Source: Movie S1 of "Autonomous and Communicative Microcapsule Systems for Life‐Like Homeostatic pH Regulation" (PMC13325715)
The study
The authors make enzyme-loaded alginate microcapsules with pH-responsive shells and test whether mixed populations can regulate the pH of their surroundings. The alginate cores are made in low-cost microfluidic chips 3D-printed in nylon by fused deposition.

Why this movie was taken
It belongs to the tests of the printed chips, before any capsules are studied. It is cited where the authors discuss flow regimes and channel dimensions. In these chips a water-based dispersed phase (sodium alginate in the microsphere work) meets a continuous oil phase at a junction, both driven by syringe pumps. The view appears to be transmitted light through the printed plastic, in a single panel; no cells, fluorescent markers or labels are seen. The paper does not name the lines or the dark-edged shape in the frames; some may belong to the printed material and not to the liquids. The chip type, liquids, flow rates, coating, frame interval and scale are not stated for this movie. One design in the paper has a dispersed-phase channel 265 µm wide at its narrowest and a continuous-phase channel 790 µm wide.

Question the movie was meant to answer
How do the liquids move through the printed channel and junction over time, and is their behaviour steady or changing?

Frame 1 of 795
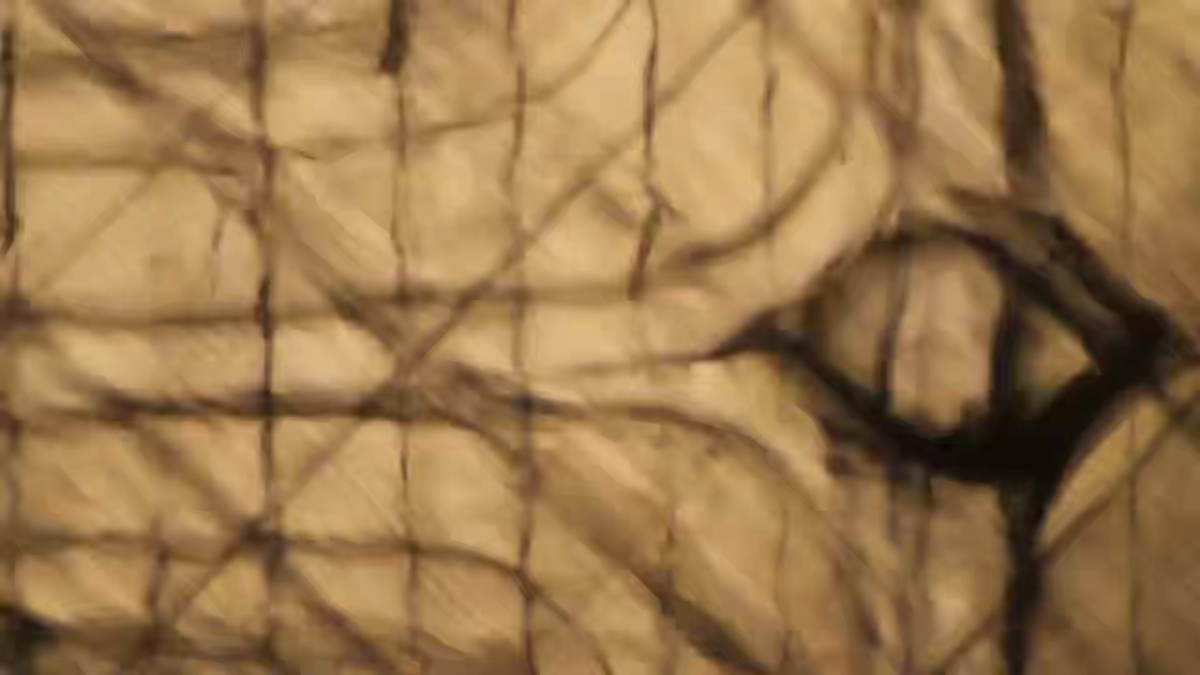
The system is a printed nylon chip that brings two immiscible liquids together to make droplets; it contains no cells. In the microsphere work, oil shears a stream of sodium alginate, and interfacial tension pinches that stream into drops that later become gelled capsule cores. Which outcome occurs depends on the balance of viscous drag, inflow and interfacial tension. Drops can form close to the junction (dripping) or from a long thread (jetting), or the liquids can run side by side without breaking up. The movie tests which of these the printed channel supports, and whether it holds steady.

Here two curved passages appear to converge on one straight channel, with a dark-edged, pointed body between them. Its tip narrows into a fine line that runs a short way along the straight channel. This is probably the dispersed phase drawn into a cone and thread by oil on both sides, its rim dark because a curved interface bends light away. It could instead be a trapped bubble or a plastic wedge, with the line marking the boundary between two co-flowing streams. The crossing straight lines are probably deposited nylon strands. No separate droplet can be made out, and one frame cannot establish flow direction or stability.

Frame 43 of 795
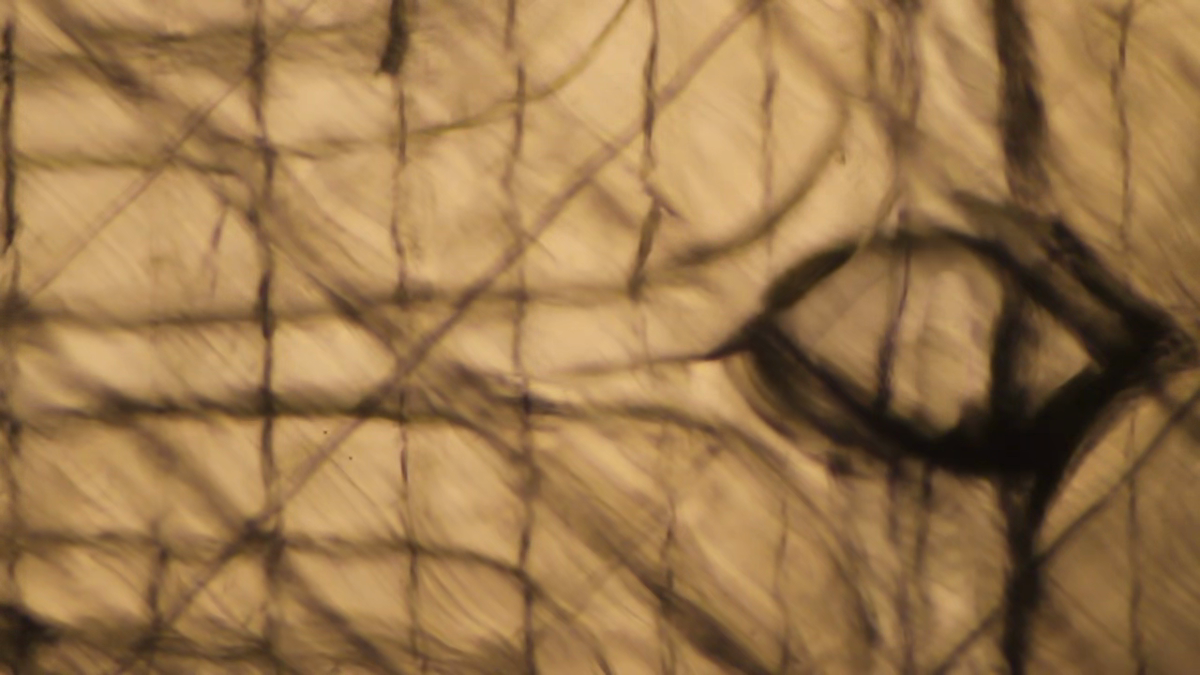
The body at the junction is filling forward, which suggests that liquid is entering it faster than it leaves through the tip. Its clear interior, blunt and set back from the tip at first, extends steadily toward the straight channel until it reaches a sharp point. Meanwhile a dark band builds up along both front flanks, probably because the interface is bulging and sloping more steeply there. The rear of the body and the surrounding strands stay put, so the whole chip has not shifted.

A solid plastic wedge could not swell like this, so at least the front margin is a movable fluid interface, although the unmoving rear edges may still be printed wall. Pump-driven dispersed phase is the likeliest filling, but a growing air bubble remains possible. The fine line ahead of the tip barely changes, so it may be a stable thread or co-flow boundary. No drop is seen to detach: the junction is slowly changing, not yet steady.

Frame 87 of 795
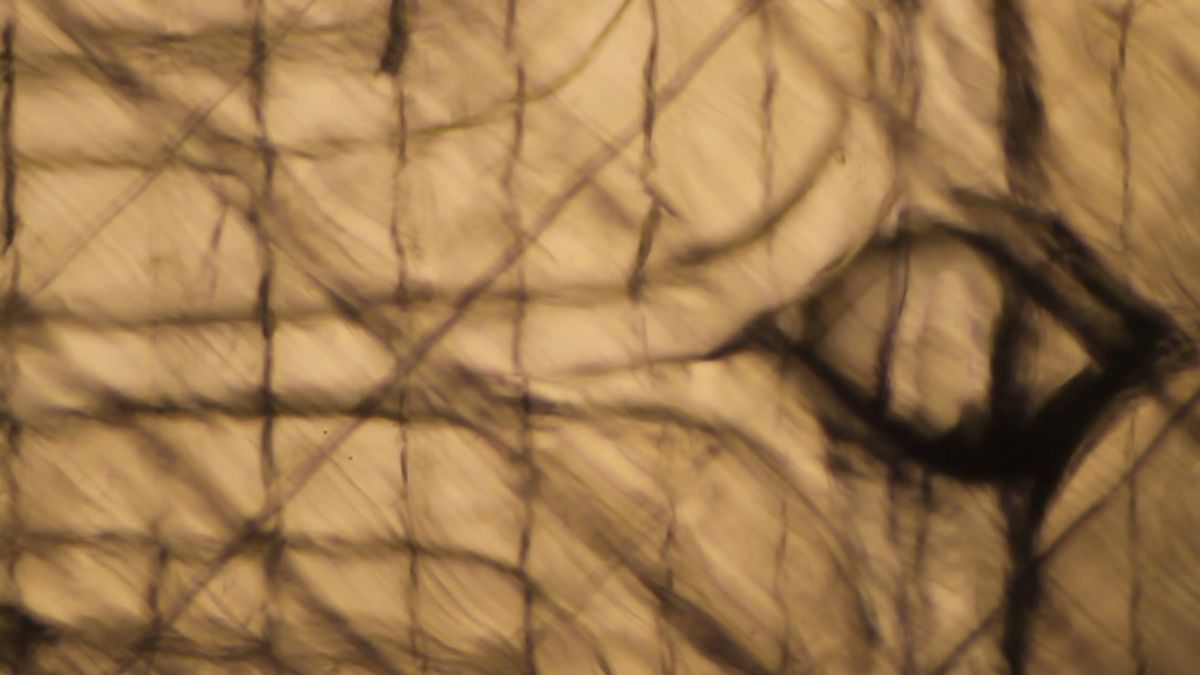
The junction appears to have discharged a portion of the dispersed phase and begun refilling, the fill-and-release rhythm expected of dripping or squeezing. Early in the interval the liquid bulges over both flanks of the point and pushes a blurred lobe into the mouth of the straight channel. Two frames after a body in that channel is still broadly joined to the inlet, a separate dark-edged body lies well downstream with clear liquid behind it, and the front is already blunt, rounded and well back from the point. The body soon leaves the view. The front then creeps forward again, its clear interior narrowing toward the point.

Fast release after slow filling suggests that oil squeezed the neck until interfacial tension pinched it off and the remaining front recoiled. The instant of breakup is missed, but the free body shows that it happened. A growing bubble that never leaves is therefore excluded, though a pumped gas is not. The point and fine line stayed put throughout, so, contrary to my earlier suggestion of a thread, they are probably printed features. The flow is unsteady and perhaps periodic; another release would test that.

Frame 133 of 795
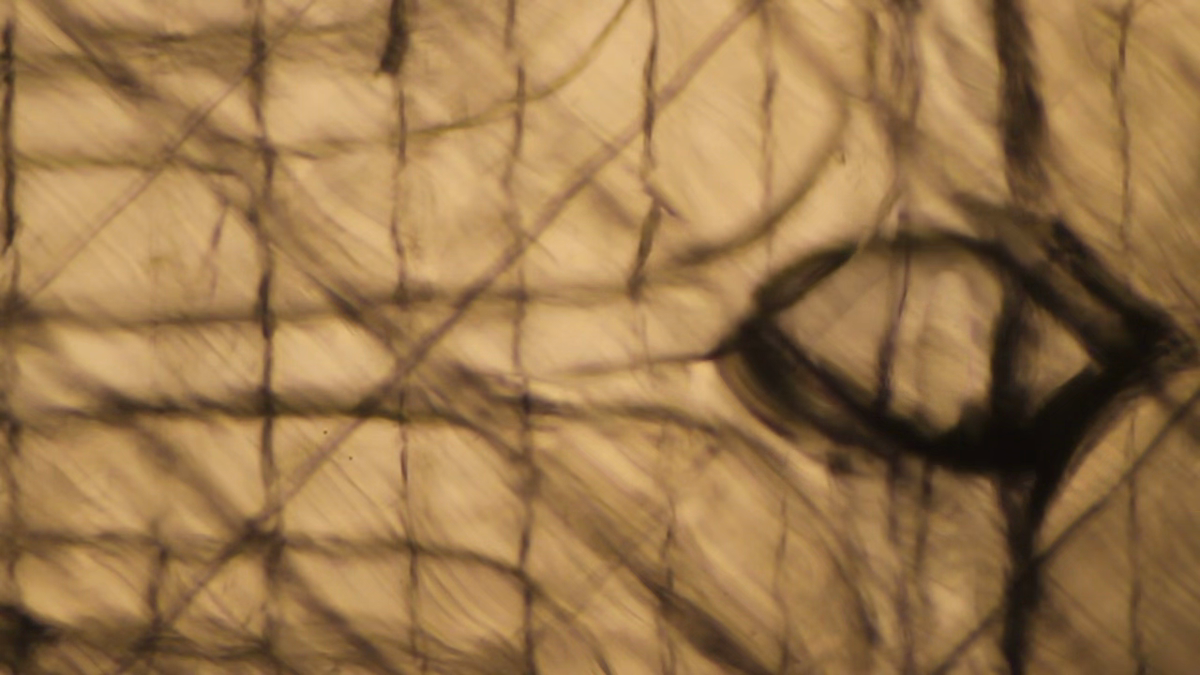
The dispersed phase is filling the junction a second time, and it is now probably spilling past the mouth of its inlet. Its clear interior first creeps toward the point with little change at the sides. Once the front nears the point, dark bands thicken along both flanks, and by the end a curved, dark-rimmed lobe bulges outward, most on one side. The flank edges stay visible inside this lobe, so they are probably printed walls that the interface is overrunning.

This repeats the earlier order, point first and then flanks, which supports a filling cycle over a one-off disturbance. While the front is confined, pumping mainly pushes it forward; beyond the walls it can swell into the passages probably carrying oil. Narrowing those passages would raise the upstream oil pressure, a likely trigger for the next squeeze. The uneven bulge may reflect unequal oil flow or rough printed walls. No second release is visible yet, so periodic breakup remains unproven.

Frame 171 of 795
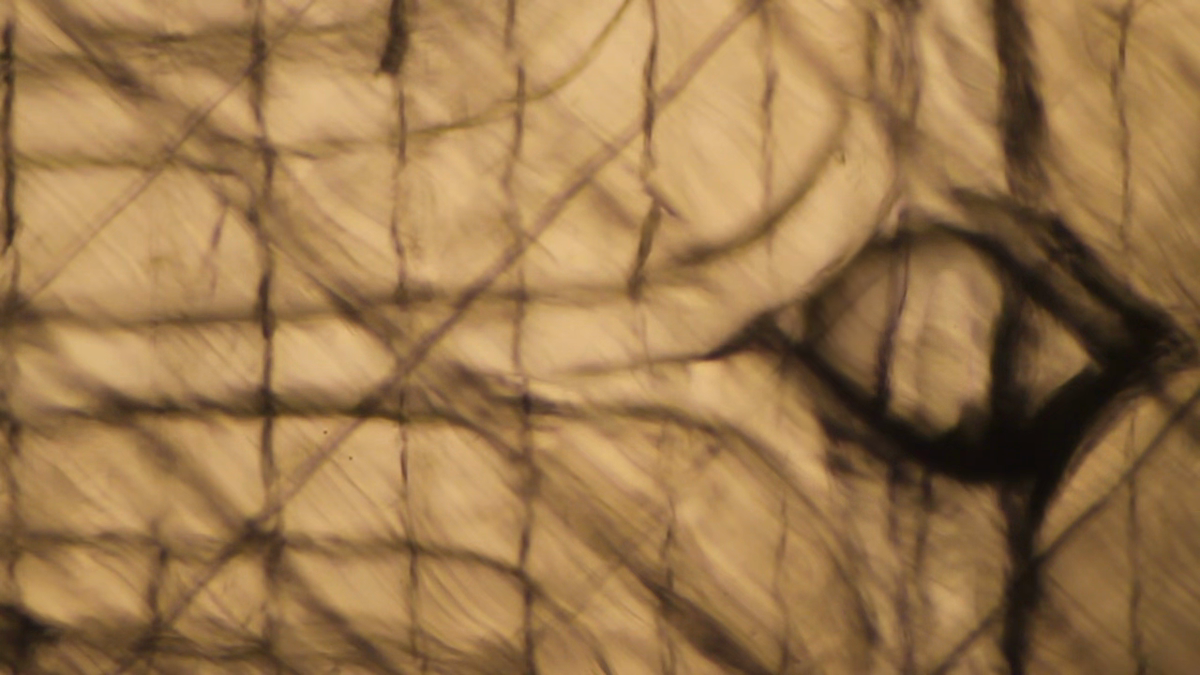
The junction releases dispersed phase a second time, then starts to refill, so the cycle now looks repeated rather than accidental. The swollen lobe leaves the flanks quickly. A shaded body with a dark, blurred end then occupies the straight channel beyond the point, which identifies that channel as the outlet. Its two margins converge back toward the point, as expected of a narrowing neck. Two frames later the body is separate and far downstream, with clear liquid behind it, and the front sits rounded and well back inside the inlet. Soon afterwards the outlet is clear.

Probably the lobe obstructed the oil until pressure and drag pushed it downstream and thinned its neck. Interfacial tension would then finish the pinch and round off the remaining front as oil re-entered the vacated tip. The front now creeps forward under slow pumping, a much slower phase than the release. The point and fine line remain after the liquid withdraws, supporting printed features. Dripping or squeezing fits better than steady co-flow or a stable jet. This release follows the first by about 87 frames, but two cannot establish a regular period.

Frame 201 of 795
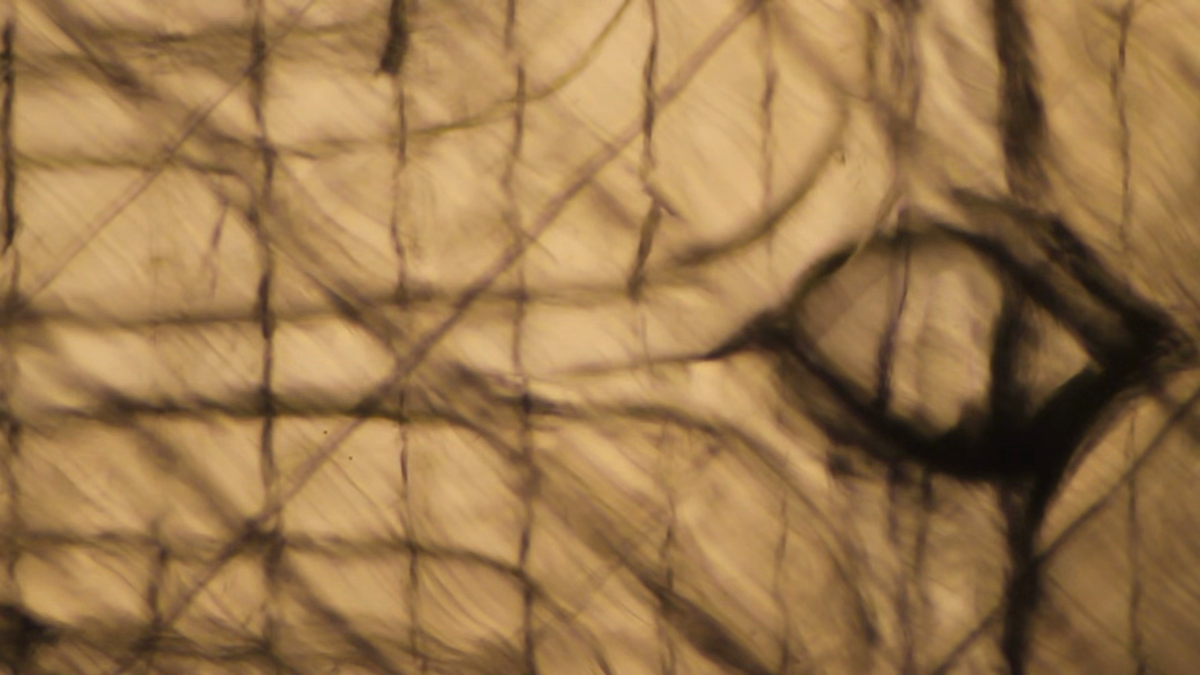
The dispersed phase is filling the inlet a third time and has not yet released. Its rounded front advances slowly and without visible reversal, until the clear interior narrows almost to the point. The outlet beyond stays clear, so this interval shows only loading.

A dark rim appears along one flank about halfway through and lengthens toward the point, while the opposite flank changes less. The interface there is probably steepening as it meets the printed edge. Interfacial tension and that edge would hold it back while the pump keeps adding liquid, so it must curve outward before it can spill into the oil passage. This rim forms while the front is still moving, so the earlier "point first, then flanks" order was too strict: the two stages overlap. The one-sided start again suggests uneven walls, wetting or oil flow.

The recurring slow fill strengthens the case for a repeating cycle, though its regularity remains untested.

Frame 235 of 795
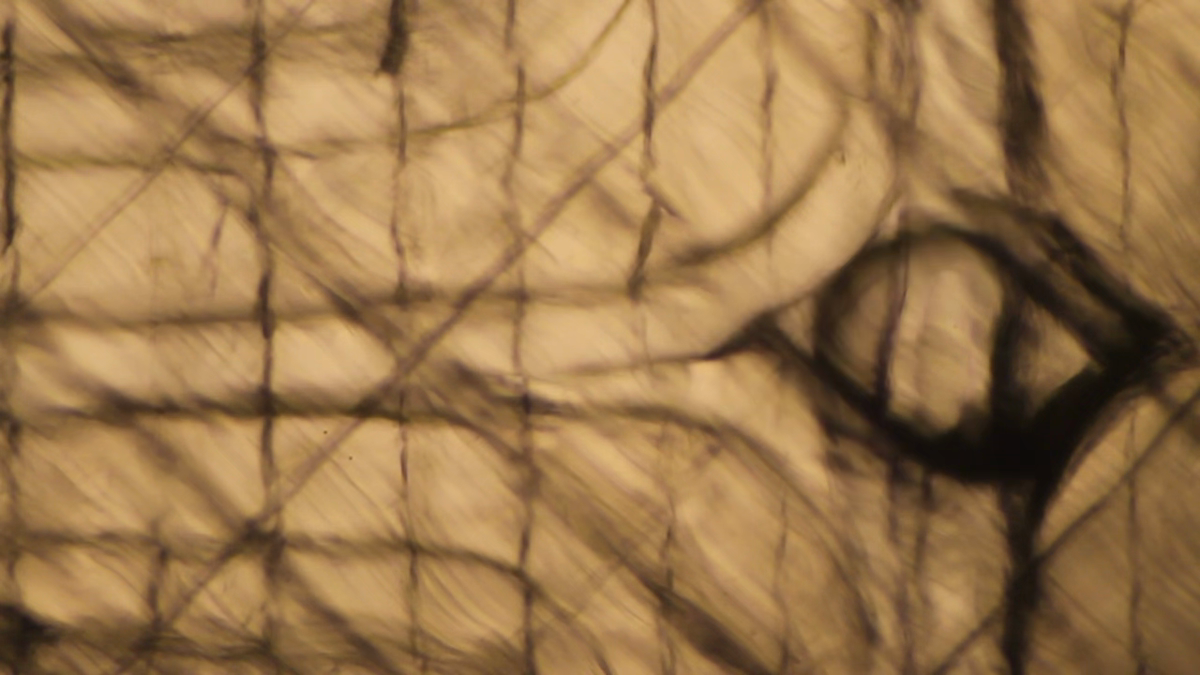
The junction completes a third load-and-release cycle, so repeated breakup, as in dripping or squeezing, is now the best reading. The dispersed phase first spills slowly over both flanks of its inlet, with dark bands thickening there. The swelling then speeds up, and a dark-rimmed lobe wraps the point on both sides, so the one-sided start does not decide the final shape.

The lobe then leaves quickly. A shaded body with a dark end occupies the outlet while liquid still fills the inlet almost to the point, and its margins converge behind it to a waist near the point, about half the outlet's width. Two frames later the body is separate and far downstream, and the front is rounded and well back; the outlet then clears. This order suggests that the neck joined body and inlet as oil pushed the body downstream, and that the front recoiled once the neck broke.

The release comes about 90 frames after the previous one, against about 87 before. That hints at a nearly regular period, though three releases are too few to confirm it.

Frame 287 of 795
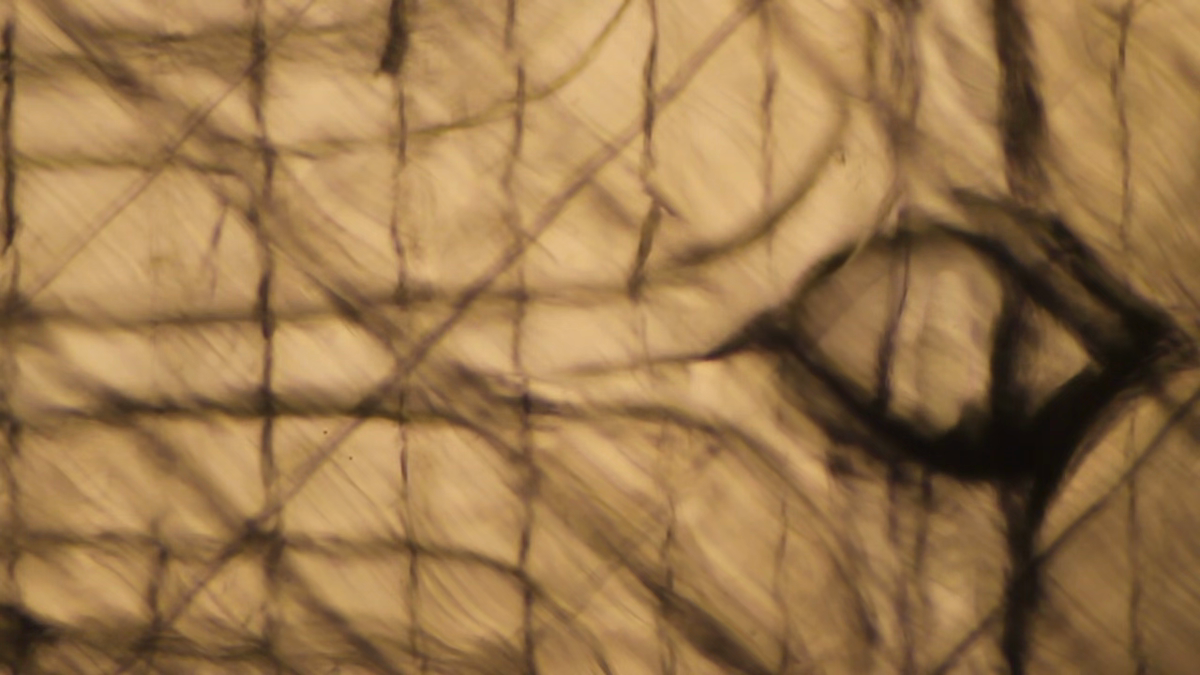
The dispersed phase is loading the inlet for a fourth time and has not yet released. The front starts rounded and set back, barely moves at first, then advances steadily until its clear interior becomes a wedge reaching almost to the point. The pale pocket ahead of it, probably oil that re-entered after the last pinch, shrinks away, so the pumped liquid is apparently pushing that oil back out through the mouth.

In the second half, a dark rim develops along the same flank that led in the previous load. By the end, a shaded band also widens outside the opposite flank. This repeated bias favours a fixed cause, such as an uneven printed edge or wetting, over a chance disturbance. The interface is probably beginning to bulge past both edges.

The nearly filled stage returns about 88 frames after the last one, close to the earlier spacing of roughly 90, so the flow looks pulsed but fairly repeatable. The outlet stays clear.

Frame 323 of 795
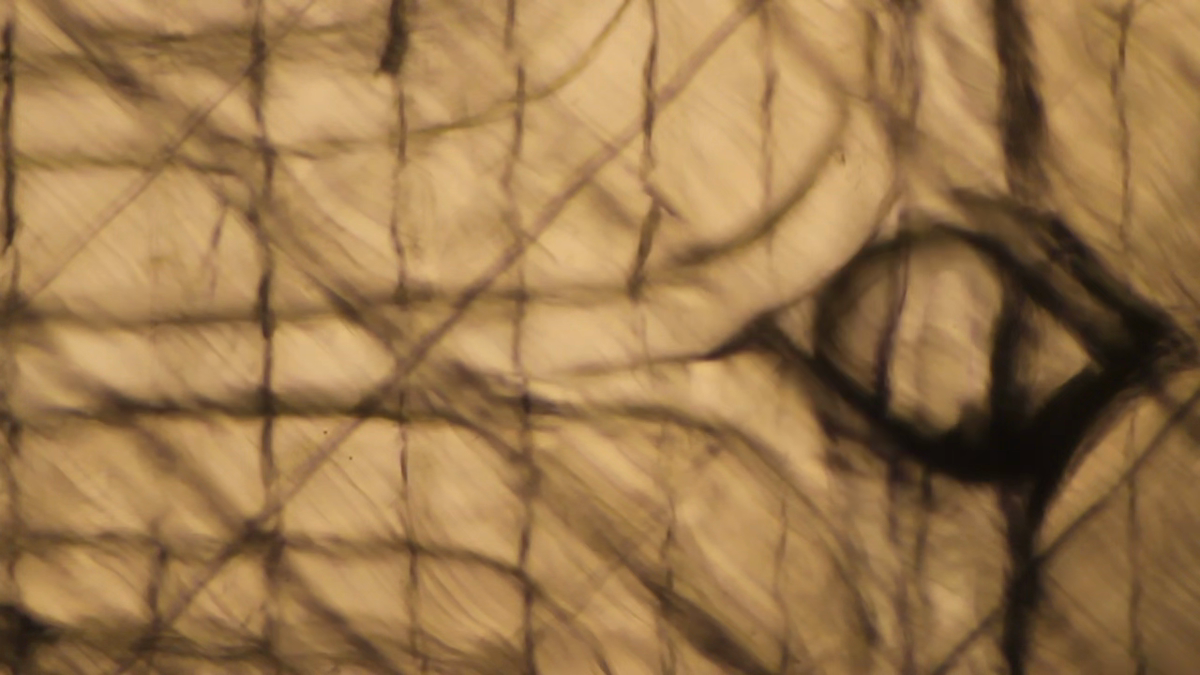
The junction completes a fourth load-and-release cycle, again following the order of the third. The dispersed phase first spills slowly past its inlet, and the dark-rimmed bulge swells over both flanks but farther on the side opposite the rim that led during loading. An early lead by one rim therefore does not predict where the lobe grows largest.

Within about six frames, the lobe gives way to a blurred, shaded body with a dark end in the outlet. Its margins converge as they reach back toward the mouth, where the inlet is still full to the point, so a narrowing neck probably still joins them as oil drives the body downstream. Two frames later the body is separate and far downstream, and the front is rounded and set back, as expected if interfacial tension recoils it after pinch-off. The outlet is then clear. The instant of breakup is not caught, but the free drop shows that it occurred.

A comparable lobe stood here at frame 133; two cycles in about 178 frames gives roughly 89 each. The flow thus looks pulsed within each cycle but nearly regular from cycle to cycle, as in dripping or squeezing under constant pumping.

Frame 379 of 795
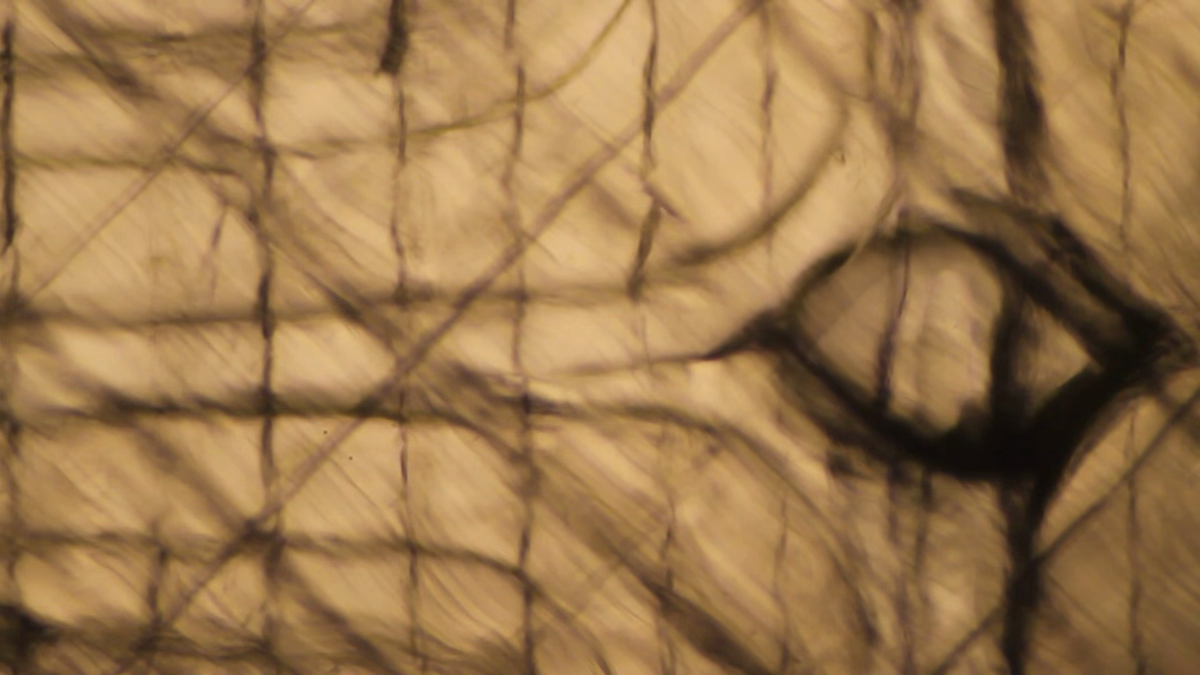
The dispersed phase loads the inlet for a fifth time and has not released: the outlet stays clear. The front begins rounded and set back, advances little at first, then moves faster until its interior tapers almost to the point and the pale oil pocket ahead disappears. This acceleration need not mean faster pumping. Because the inlet narrows toward its mouth, a constant inflow would push the front farther for each added volume.

The dark rim again starts partway along the same flank and lengthens toward the point, while a fainter shaded band widens outside the other flank. A third such start strengthens the case for a fixed asymmetry in the printed edge, wetting or oil supply.

A similar stage returns about 88 frames after the last one, the same spacing as before, so the cycle remains nearly regular. If the inflow is steady, each release should carry a similar volume, although no drop has been measured here.

